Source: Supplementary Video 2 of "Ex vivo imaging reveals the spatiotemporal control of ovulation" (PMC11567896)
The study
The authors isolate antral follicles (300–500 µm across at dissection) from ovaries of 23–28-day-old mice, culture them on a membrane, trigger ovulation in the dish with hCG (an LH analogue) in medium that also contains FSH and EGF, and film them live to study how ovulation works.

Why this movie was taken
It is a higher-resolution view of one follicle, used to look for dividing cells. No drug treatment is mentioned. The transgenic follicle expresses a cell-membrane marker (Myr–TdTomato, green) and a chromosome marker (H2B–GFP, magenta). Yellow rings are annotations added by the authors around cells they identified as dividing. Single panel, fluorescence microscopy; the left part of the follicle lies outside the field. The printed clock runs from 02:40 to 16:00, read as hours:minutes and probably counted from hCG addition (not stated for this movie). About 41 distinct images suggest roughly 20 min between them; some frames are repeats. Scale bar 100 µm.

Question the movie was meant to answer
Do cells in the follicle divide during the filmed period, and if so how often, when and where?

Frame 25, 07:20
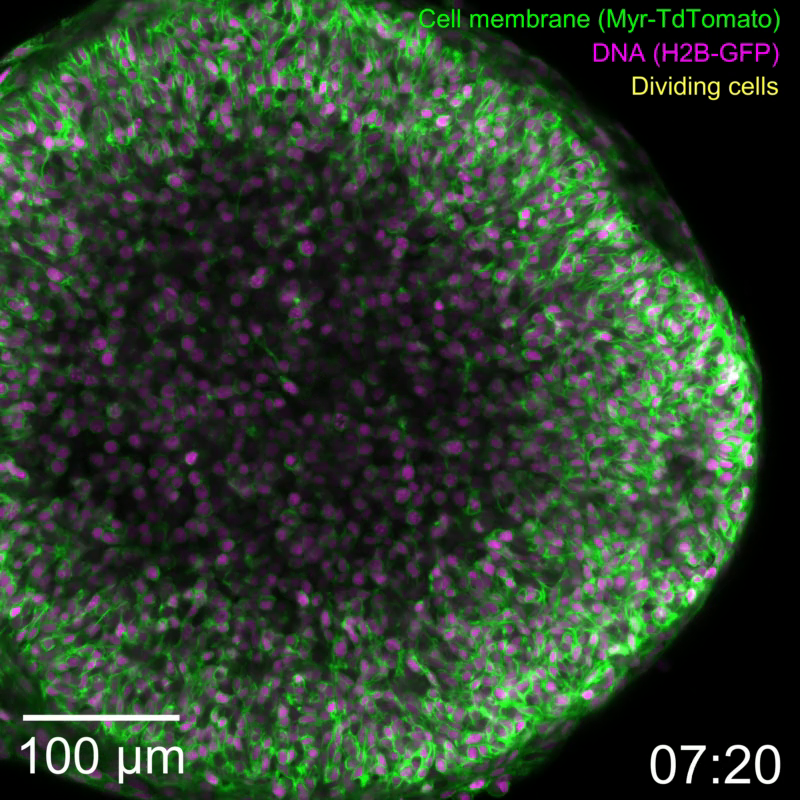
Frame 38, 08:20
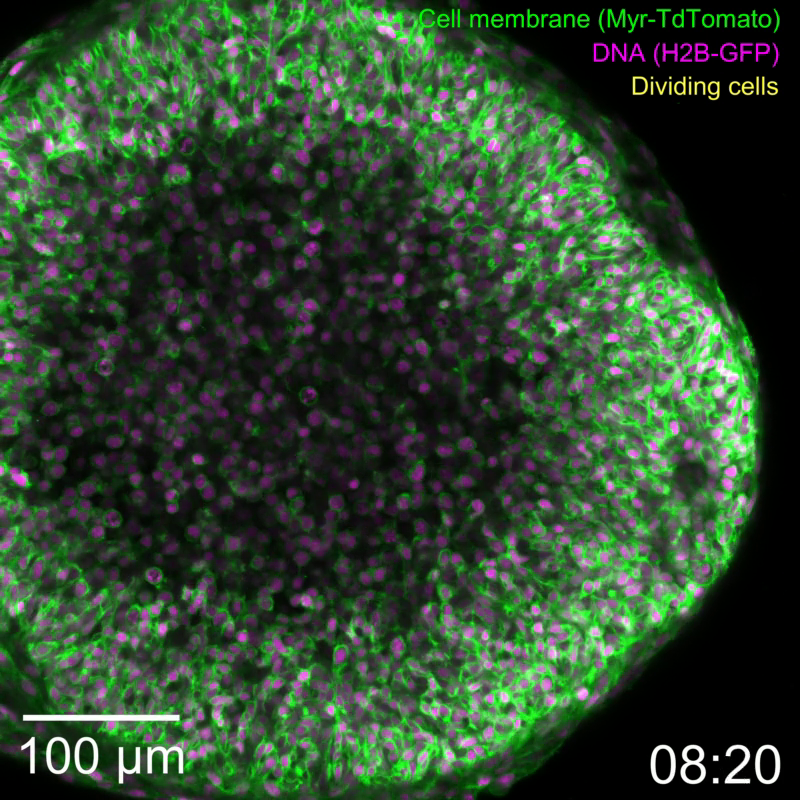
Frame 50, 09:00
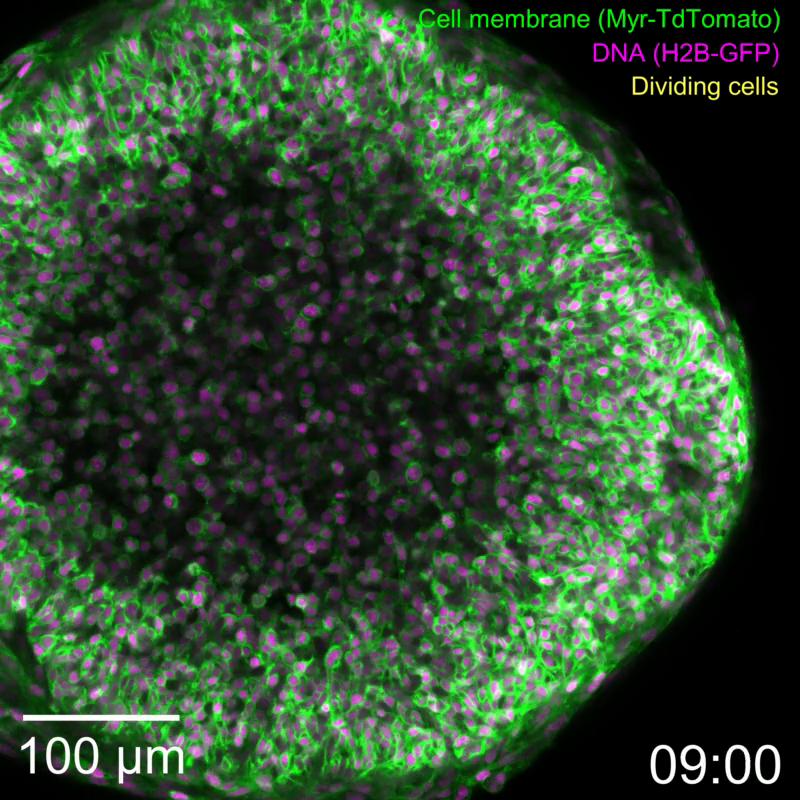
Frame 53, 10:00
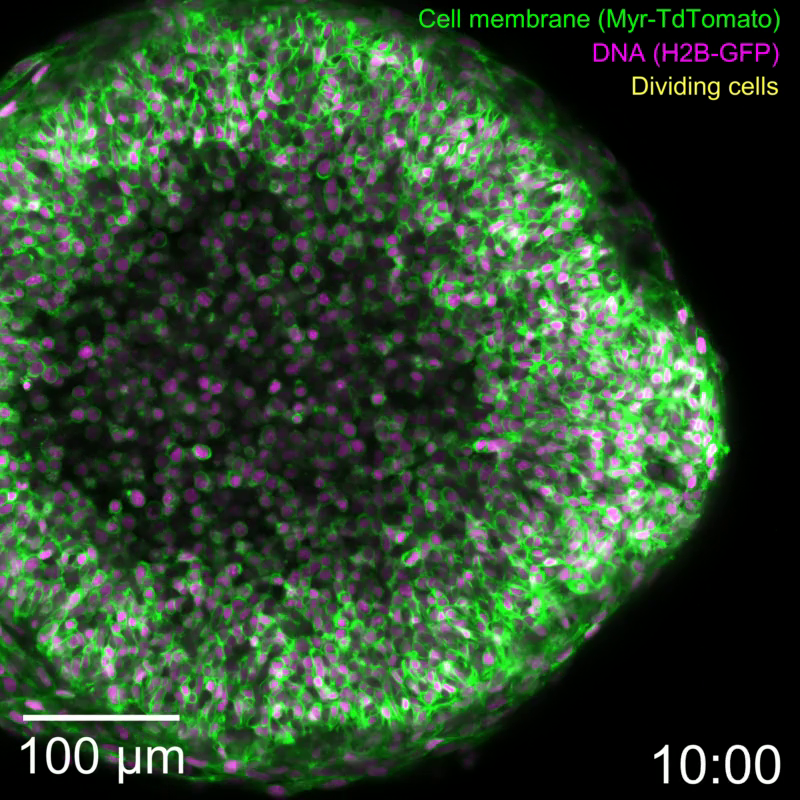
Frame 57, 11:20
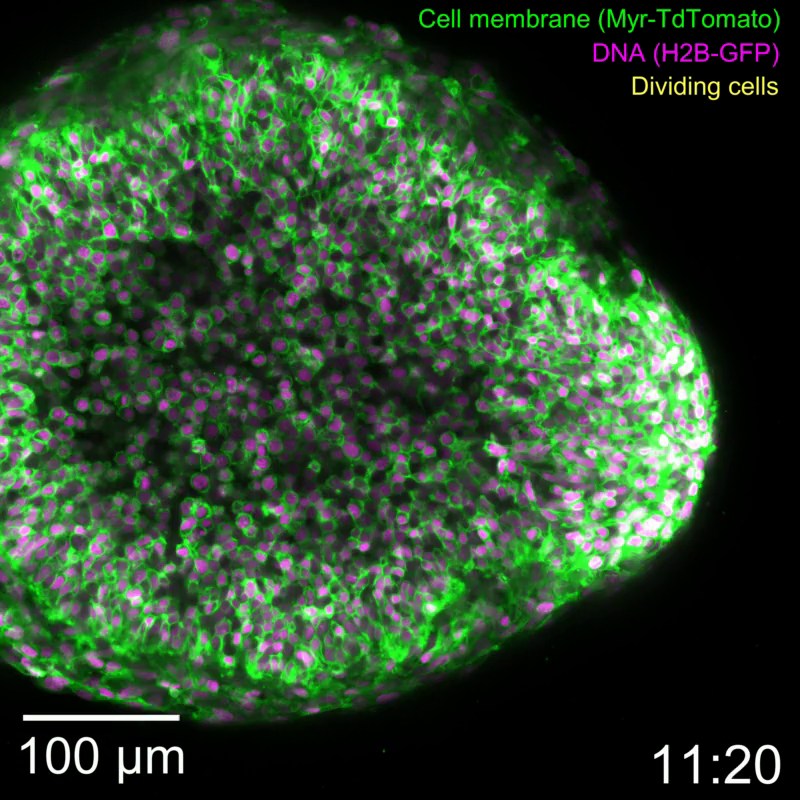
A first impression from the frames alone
A local gap in the granulosa layer marks the future exit site about six hours before rupture. Seen: a dark, cell-poor patch sits among the granulosa cells of the far wall by 06:40 and stays in nearly the same place through 08:20, 08:40 and 10:00. It is not evident while the cells are packed tightly at 10:40-11:20. At 12:20-12:40 larger pockets open in the same region, and the wall over them is gone by 13:20. Inference: the granulosa layer may loosen at the exit site well before contraction, through a local hyaluronan-rich or fluid pocket or local loss of adhesion. The site would then be chosen during expansion, not only by the later squeeze. Because the gap disappears in between, continuity between the early gap and the late pockets is unproven; it could also be a dim out-of-plane region.

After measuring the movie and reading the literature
A brief pocket near the future exit
In one of three filmed mouse follicles, a dark hole about two cells wide opened inside the wall hours before the egg left and then closed; the wall later broke in the same sector, but the other two follicles showed no such hole, so it cannot be called a marker of the exit.

What went against it comes first. The claim that an early gap marks the exit needs repeats, and 0 of 2 other follicles with cell markers show one. It needs depth information to prove an empty space, and this movie has one plane. It needs a blind test over many walls, which cannot be run here. Those two movies are coarser, so their negative result is moderate evidence.

When a follicle prepares to ovulate it swells, its muscle coat squeezes, and the wall gives way at one place. The dark hole seen by the first reader, near that place and hours earlier, is there. A faint minimum can be followed from 04:00 and becomes clear at 06:20-06:40, 42-50 um from the outer edge. Its area below half the local brightness rises from 18 um2 at 05:40 to 311 um2 at 08:20, about two cells across, and falls to 33 um2 at 10:40. Chromatin signal in it drops by about 43%. The membrane signal barely drops; its contrast comes mostly from brightening around it. It is gone at 11:00-12:00. Larger pockets open at 12:20-12:40, and the wall is open by 13:20. Other minima in the visible wall are as dark: two proved thecal or stromal, two near the edge were not inspected, and part of the wall is out of view.

Flow tracking carries the gap's tissue into the zone of late pockets, 15 um from the nearest pocket minimum and 44 um from another. Tracked backward, one pocket lands 14 um from the gap but another 43 um away. So the sector matches in one follicle; continuity does not follow, because the gap closes in between.

The best account is a small transient pocket, opened in expansion and pressed shut as the wall packs. Blurred nuclei inside it keep an out-of-plane dim region alive as a rival. What fills it, what makes it and whether it affects rupture are untested. Fluid is plausible, since the paper measured dye accumulating between mural granulosa cells by 9 h; local cell departure by LH-driven migration is another route.

The paper already argues that the exit is set early, since theca there is thinner at 0.5 h after hCG (Fig. 4i), and it covers late thinning and wall gaps (Fig. 5). An apical anti-adhesive granulosa zone has been proposed from SEMA7A. What is left as new is one early granulosa pocket, in 1 of 3 follicles, not found in the passages and figures read. It is a lead of low weight.

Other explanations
1) Partly out-of-plane dim tissue, or a fold or antral pocket crossing the single plane (about 25%). For: faint blurred nuclei inside the patch at 08:40-10:00; the focal plane moves relative to a growing follicle; green contrast is largely ring brightening. Against: sharp neighbours, smooth motion over more than 4 h, a fall of red in the core. Needs a z-stack, which the movie lacks.
2) Early sign that fixes or reports the exit (about 8%). For: same sector by flow. Against: 0 of 2 other follicles, closes before rupture, and the exit zone is wide against the visible arc, so a chance match is plausible (inference; no placement null was run).
3) Local hole left by LH-driven inward migration of granulosa cells (about 10%, one cause within the main reading). For: such migration is published. No cell was tracked out of the patch.
4) A dead-cell space or Call-Exner-like space (about 10%, also within the main reading). No fragments noticed; not tested.
5) Bleaching, compression, splice or display artefact (<3%). The movie brightens overall, and repeats are annotation holds.

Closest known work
Nearest: PMC11567896 (source, opened in passages). Same: exit sector already different (thin theca) before contraction, fluid between mural cells, late wall gaps. Left as new: only a discrete granulosa pocket in expansion, in one follicle. PMC10628455 (opened in passages): anti-adhesive SEMA7A enriched in granulosa at the mouse follicle apex, falling after hCG; the authors suggest an apical zone refractory to cell contacts. Same idea, fixed tissue, no gap in the passages read. PMC13271095 (opened in passages): live LH-induced inward migration of mural granulosa cells in similar cultures; no exit-site gap in the passages read. PMC13232339 (its preprint, opened; only reference-list hits). Seen as abstract openings only: PMC11434234 (mural layer stiffening), PMC5805282 (fibronectin-integrin), PMC12306970 (N-cadherin).

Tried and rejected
Came out against the claim: repeat in Video 1 (0; early minima lie 340-600 um from the exit at labels, the satellite-follicle junction or other walls, and minima near the exit appear only from 08:40 at the antrum edge). Repeat in Video 3 (0; the strongest early minima lie 220-270 um from the exit in a thecal bulge, with only weak antrum-edge dips of 0.68-0.71 about 50 um from the exit). Back-tracking of all late pockets to the gap (one at 14 um, one at 43 um). Limits: those movies have coarser pixels and one plane, so a 20 um pocket could be missed.
Could not be run or was not run: z-stack, fluid or hyaluronan label, adhesion test, drug controls, blind multi-follicle prediction, random-placement null. No calls are left to inspect the minima at (42,56) and (576,146) or the unopened figures.
Rejected as equal granulosa gaps after viewing: (664,240) and (10,640).

